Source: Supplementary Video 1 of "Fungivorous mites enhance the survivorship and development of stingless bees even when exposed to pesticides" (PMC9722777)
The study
The authors rear larvae of the stingless bee Scaptotrigona postica in vitro, with or without the fungus-feeding mite Proctotydaeus (Neotydeolus) alvearii, on plain or pesticide-dosed food (thiamethoxam or dimethoate), and compare survival, development time and body size.

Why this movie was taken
It is part of the behavioural observations of the mites, separate from the pesticide tests. A brood comb was taken from a hive, its cells uncapped, and kept in a Petri dish with wet cotton for humidity. It was filmed from above through a stereomicroscope with a camera (Leica M205 C). Single view, no staining or fluorescent marker. The comb holds brood cells with bee larvae and larval food; the mites appear as small white points. Combs with brood from eggs to 48 h old larvae, and others with 72 h old larvae, were observed for up to 4 h each; which comb this is, the playback speed and the scale are not stated.

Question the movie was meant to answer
Where are the mites in an opened brood comb, and what do they do around the larvae and the food?

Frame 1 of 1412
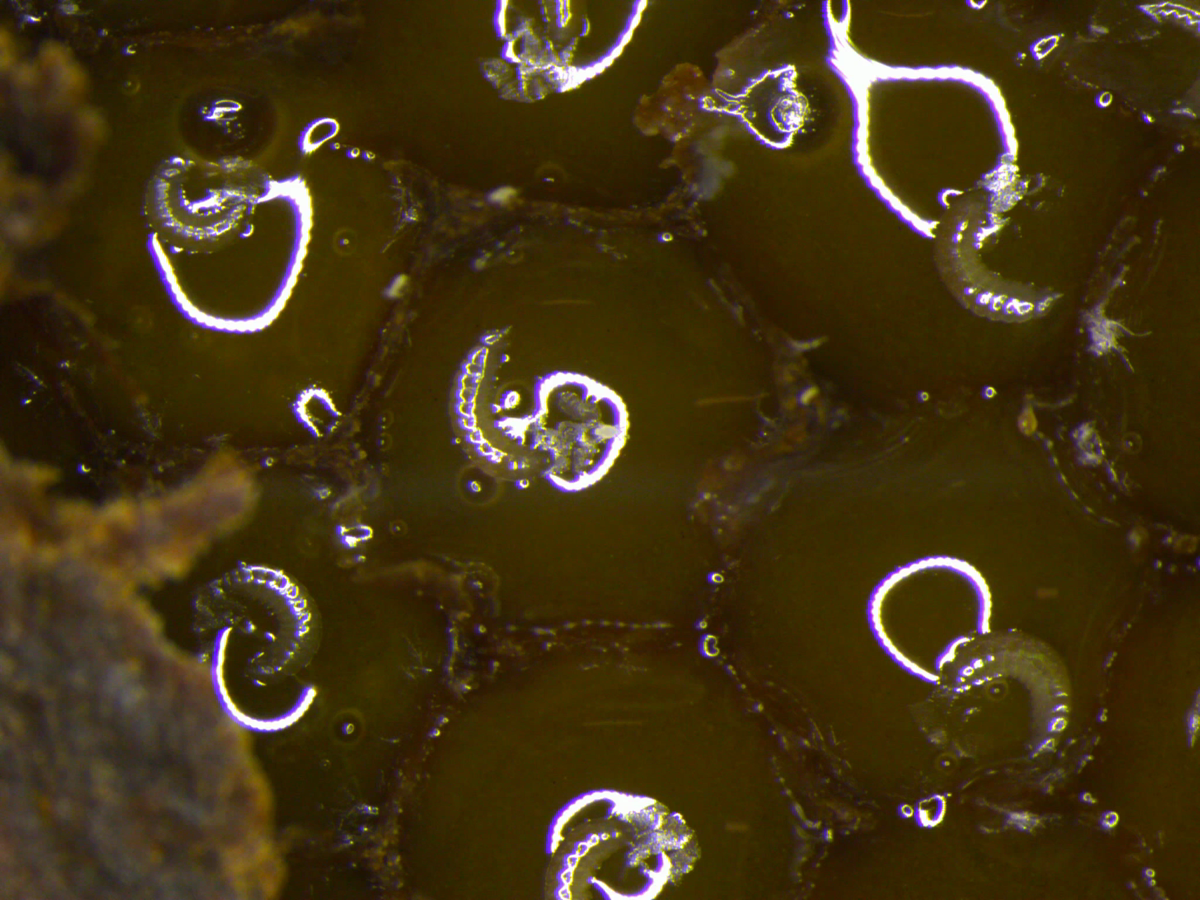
This is an opened nursery of *Scaptotrigona postica*, a mass-provisioning bee. In stingless bees, workers fill each cell with liquid food (pollen, honey and glandular secretion), the queen lays an egg on it, and the cell is sealed, so the larva normally develops on one fixed provision without further feeding. Here the cells are still nearly full, and small, curved, segmented larvae lie at the food surface, each occupying only a small part of its cell. They have therefore probably eaten little, which suits the younger comb, although the age is not stated. The crumpled, translucent material beside several larvae may be eggshell or shed cuticle.

Fungi matter here as food as well as spoilage. In the related *S. depilis*, a yeast-like *Zygosaccharomyces* grows where the cell wall meets the food, and the larvae must eat it to pupate (PMC5773678). A fungus-feeding mite could therefore thin harmful moulds or compete for a useful fungus. White, thread-like tufts stand on some partitions, but they could be fungal growth or frayed wall material. The movie asks whether the mites use the walls, the food or the larvae themselves.

At this moment, the best mite candidates are pale ovals on the partitions around the central cell, and one at the outer edge of the crumpled material beside the central larva. Movement must confirm them, since bubbles and wet surfaces also give small bright reflections.

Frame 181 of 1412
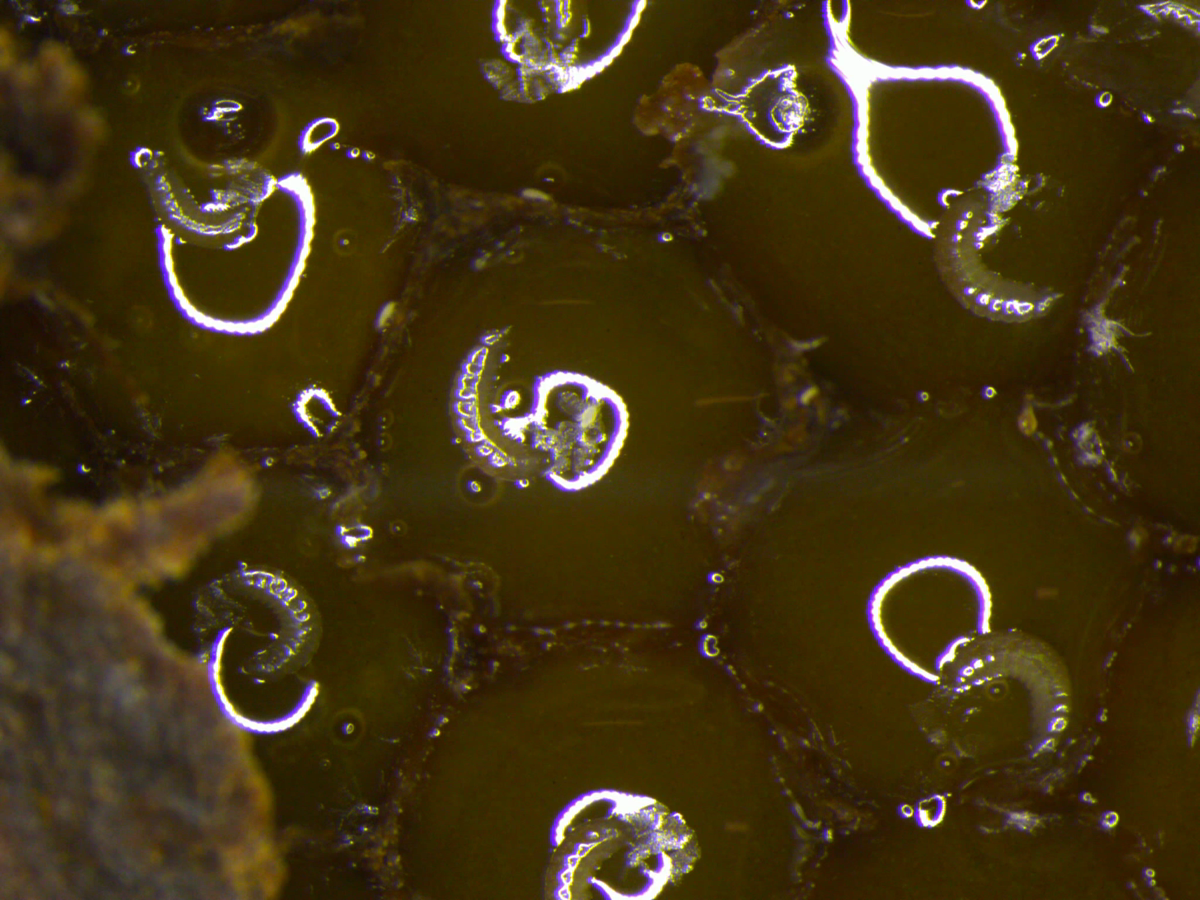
The larva beside the large air bubble is alive and actively changing posture. It opens from a tight C into a shallower curve early in the interval, swinging one end outward across the food while the other stays by the crumpled material, then largely holds the new shape. A local change like this fits contraction of its body-wall muscles rather than drift of the food. It is probably repositioning, perhaps to feed or breathe, but no mouthpart movement shows which.

The larva in the cell below has a bout of its own: a bright arc of liquid swells beside its free end from about frame 103 to 157 as its segment reflections rearrange, then collapses. No mite is visible on it, so the bout looks spontaneous.

Movement now supports calling the pale ovals mites. One creeps about one body length along the wall between the bubble-side larva's cell and the central cell, and another does the same along the central cell's upper rim. The walls give them footing above the sticky food, and may offer fungi to graze, though feeding is not visible. A third walks from the outer edge of the crumpled material into it and turns there, so it uses probable eggshell or shed cuticle as a perch or feeding site, with no evident attack on the central larva.

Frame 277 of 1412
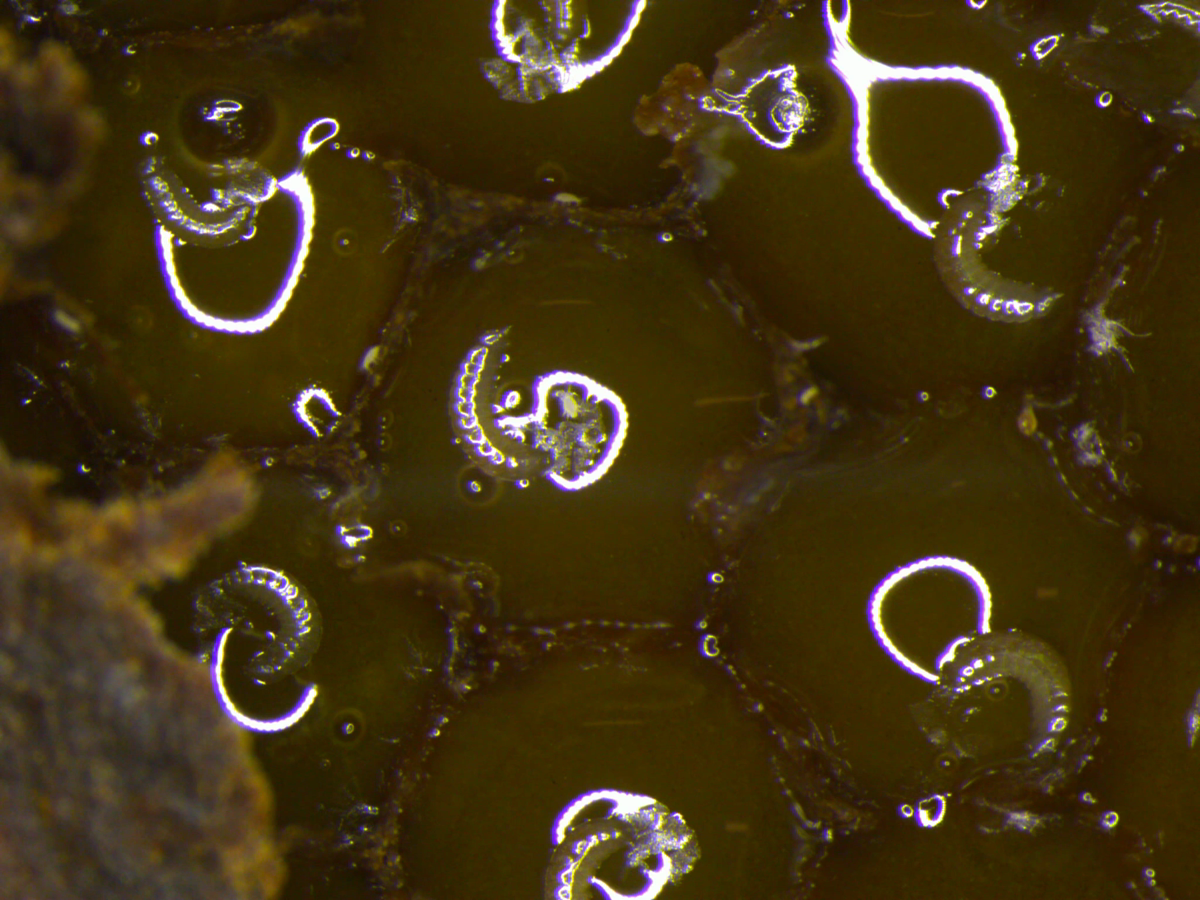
The mites keep to the walls and debris while the larvae stay mostly in place. The mite between the bubble-side larva's cell and the central cell walks on along the partition, quickest at first and more than a body length in all, and another has edged along the central cell's upper rim. A further pale, elongated body, probably a mite, comes into view on the opposite margin of the bubble-side cell. This progress along wall surfaces suits searching or grazing on cerumen, though no mouthpart contact can be resolved.

The mite in the crumpled material beside the central larva turns and shifts but does not leave it, so it is still exploring or feeding on that debris. The larva itself keeps its curve and shows no visible reaction.

Late in the interval, the bubble-side larva draws its outer end back. The bright ring that had sat at its tip since it opened is left just beyond it, which suggests a bubble or a dimple in the liquid surface rather than part of the body. Its segments stand out more separately, consistent with muscular contraction that shortens or slightly dips the body.

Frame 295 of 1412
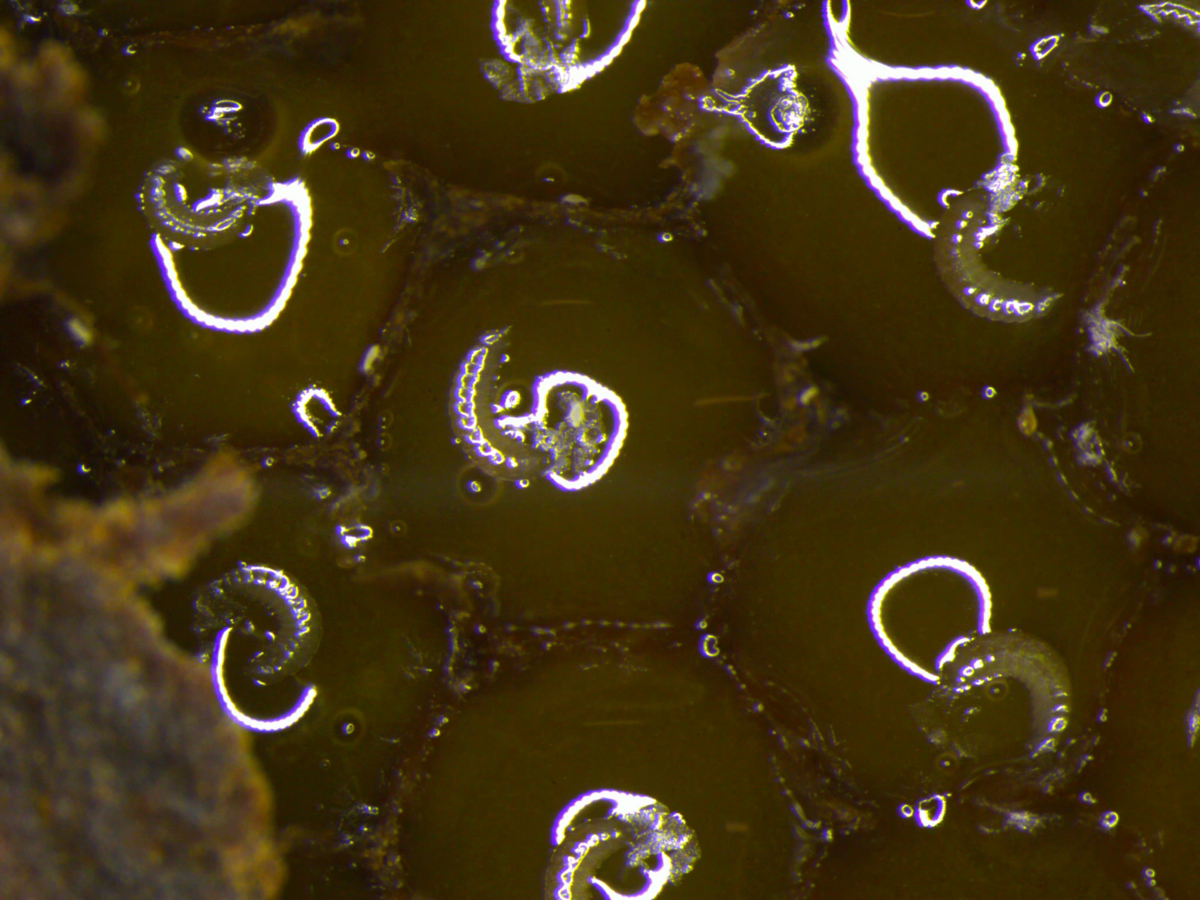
The bubble-side larva bends back into a tighter C, reversing the earlier opening. Its outer end draws inward in steps, with little change at first and the clearest curling just before this frame, while its other end stays by the crumpled material. This alternation of opening and curling suggests slow body-wall flexion, with shortening along the inner side of the curve, rather than travel across the food. It might shift the mouth or bring fresh food within reach, but feeding is not visible.

The bright spot beyond the outer end follows it inward, so it is probably liquid or a bubble held at the tip, although a mite cannot be excluded.

The elongated body on this cell's opposite margin creeps along the wall, strengthening its identification as a mite. The mite on the central cell's upper rim advances slightly, and the one on the shared partition barely moves. None visibly drives the larva's movement, which is probably spontaneous.

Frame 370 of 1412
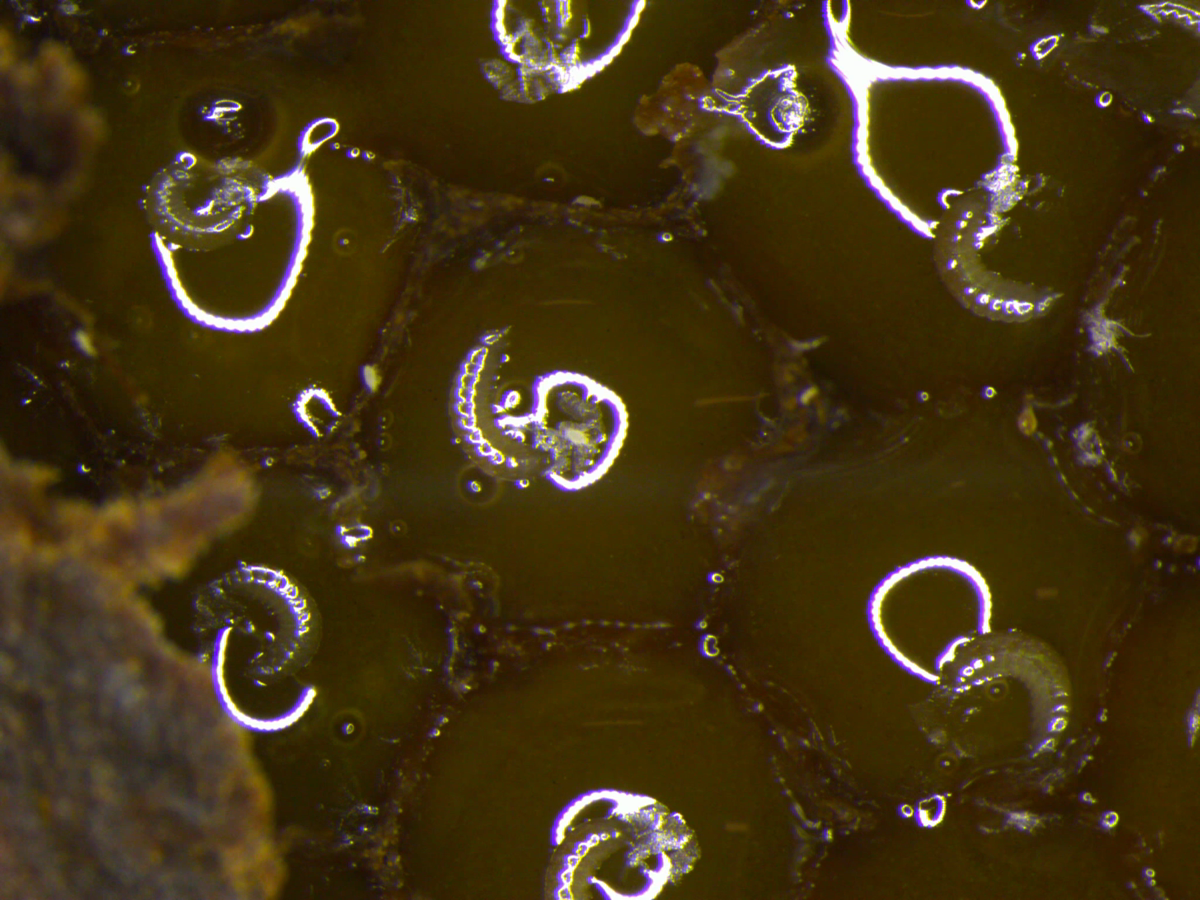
The bubble-side larva continues to curl, then largely holds its posture. Most of the change comes in the first half of the interval: its curve tightens and the gap between its outer end and the crumpled material narrows, while the opposite end stays put. Its body-wall muscles are probably shortening the inner side of the curve against internal fluid pressure, as in other soft-bodied larvae. The food surface deforms with it: the bright meniscus reflection beside the crumpled material stretches into a link with the small loop nearby. The spot at its outer end now looks ring-like, favouring a bubble or liquid rim over a mite.

The mite on the shared partition creeps a little farther along the wall, turns slightly, then nearly stops. The mites on the opposite margin and the central rim also advance slightly, and the pale body in the central larva's debris shifts within it. Such short moves and pauses could be grazing or searching; feeding is not resolved. The central larva shows no visible response.

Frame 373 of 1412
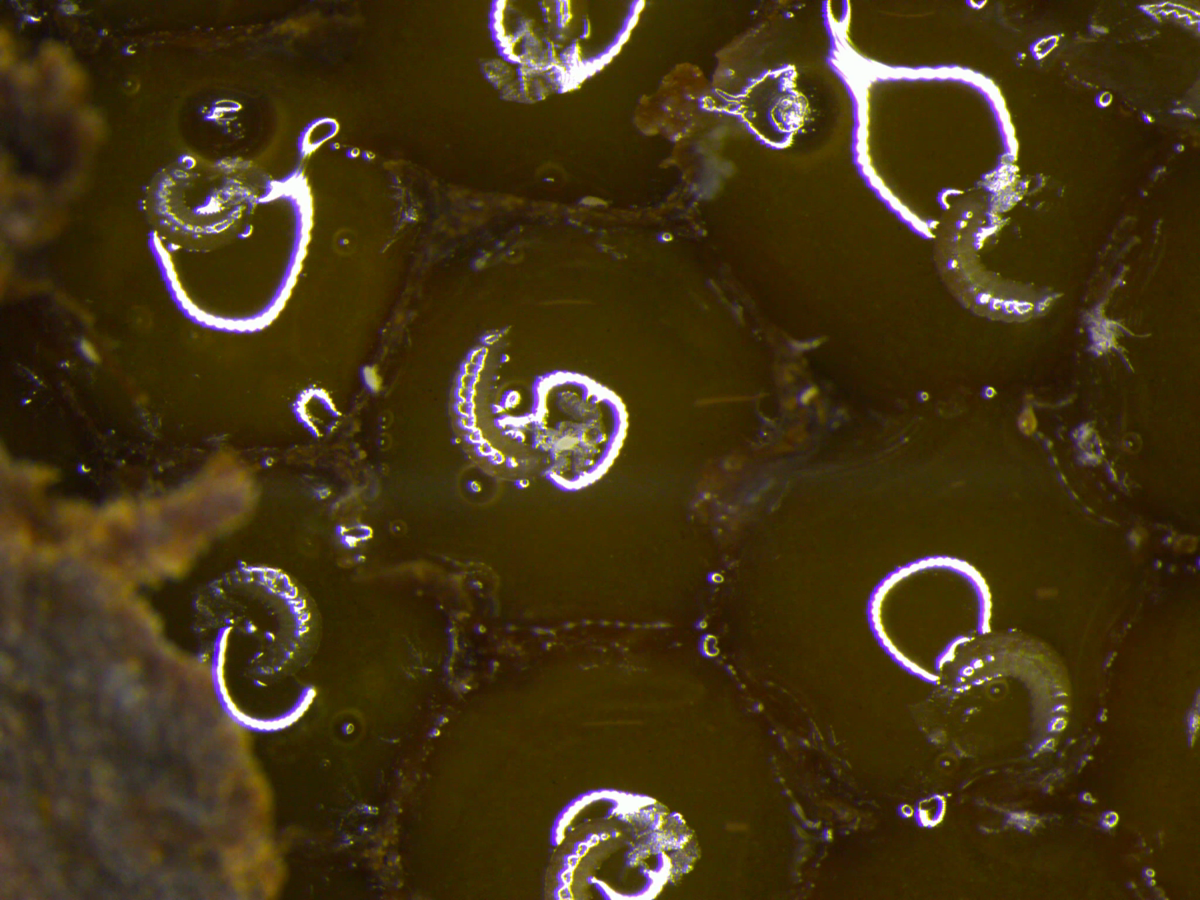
The bubble-side larva holds its tight curl across this single step of the recording, but it or the debris disturbs the food surface within the curve. The bright liquid reflection there widens beside the crumpled material, and the meniscus link next to it thickens slightly, while the larva's outer end barely moves. A small flexion at the end hidden by the debris probably tilts the liquid film. Swallowing could do the same, but no mouthparts are visible.

The mites move independently, some walking while others pause. The one on this cell's opposite margin advances about a quarter of a body length along the wall, and the one on the central cell's upper rim at most edges forward. The mite on the shared partition stays in place, with at most a slight turn. In the central larva's debris, the mite swings its body and shifts toward the larva. The central larva still shows no visible response. Because the movie advances in held stills, such jumps do not show how fast the animals move. The pattern fits individual searching or grazing, with no feeding resolved.

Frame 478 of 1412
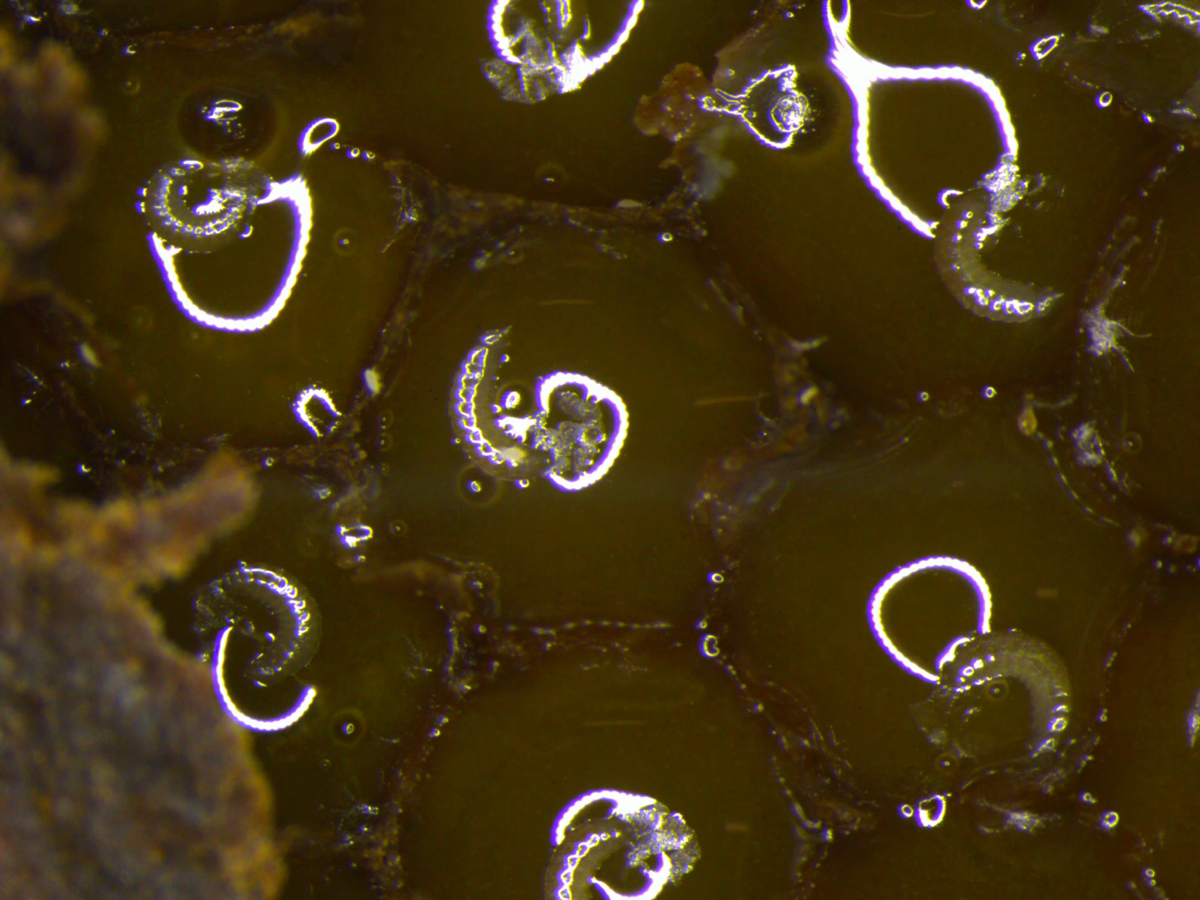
The mite in the central larva's debris leaves its perch and crosses to the larva. It first shifts within the crumpled material, then advances in several short steps to the end of the larva's body nearest the debris, which it has mounted by about frame 451, and stays there for the rest of the interval. It appears to lie on or against the cuticle, so the debris probably serves as a bridge over the sticky food. It could be searching or grazing films on the cuticle, but no mouthpart contact is resolved. The larva keeps its posture, with no visible wound; the bright food film between its body and the debris rearranges as the mite passes, which a small larval shift or the mite itself could cause.

The bubble-side larva remains curled, but its segments become more distinct and a small new meniscus forms against its outer flank. It has probably rolled slightly or risen in the food through body-wall contraction.

Elsewhere, the mite on the central cell's upper rim walks on along the wall, about a body length or more. The one on the shared partition stays put, and the one on the opposite margin advances a little farther, then stops.

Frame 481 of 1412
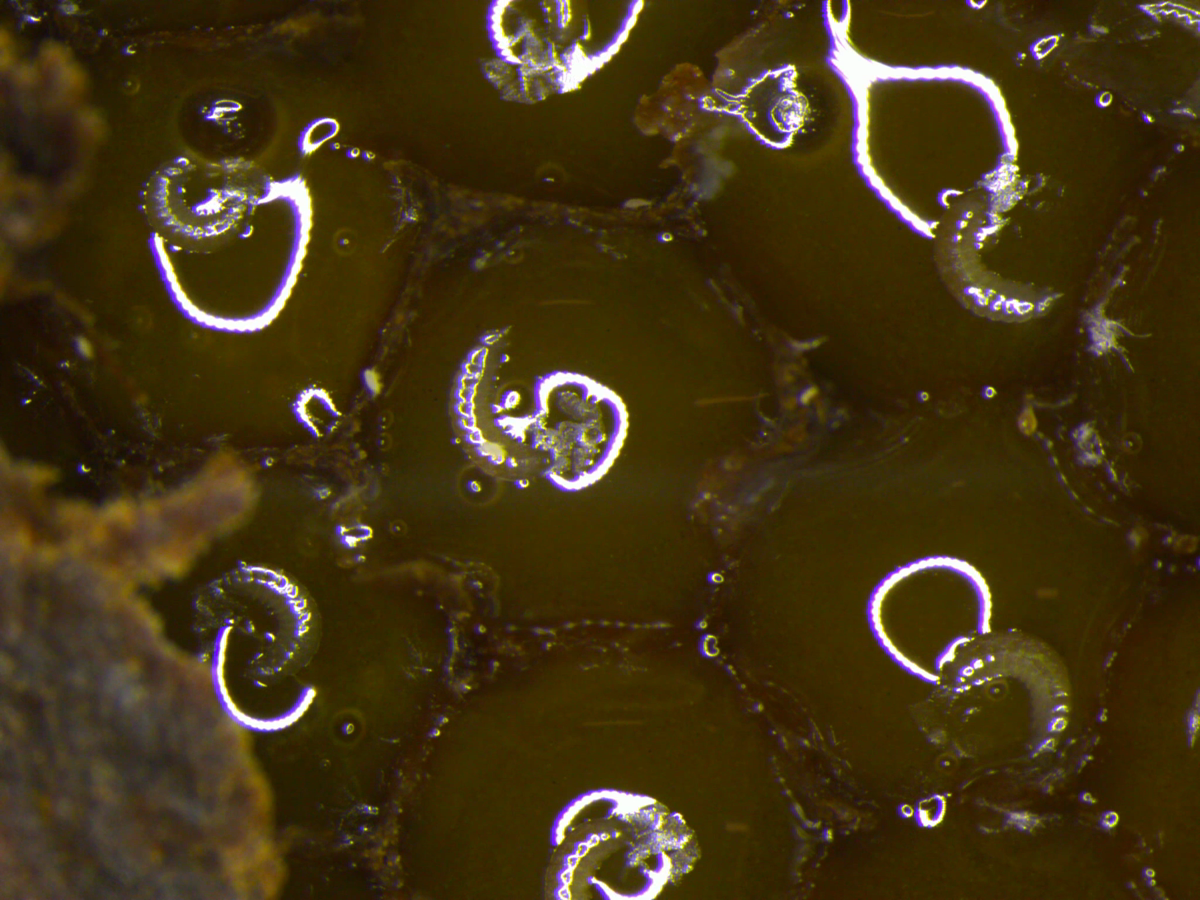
The mite on the central larva walks farther onto its host, moving from the end near the crumpled material along the curved body. Its pale outline now overlies the row of segment reflections, which strengthens the case that it is on the cuticle rather than merely beside the larva. The exposed cuticle offers footing above the sticky food, and any film of food or microbes there could be worth grazing, but feeding is not resolved. The larva neither bends nor pulls away, so this light contact provokes no visible defence.

The bubble-side larva relaxes its curl slightly, widening the space inside its curve as its outer end shifts. The meniscus recently formed against its outer flank shrinks to a detached spot. A small roll or dip in the food, driven by body-wall muscles, probably broke that liquid contact.

The mite on the opposite margin reverses: after its pause it backs or turns along the stretch of wall it had just walked, by about a quarter of a body length. The one on the central rim advances slightly, and the one on the shared partition stays put.

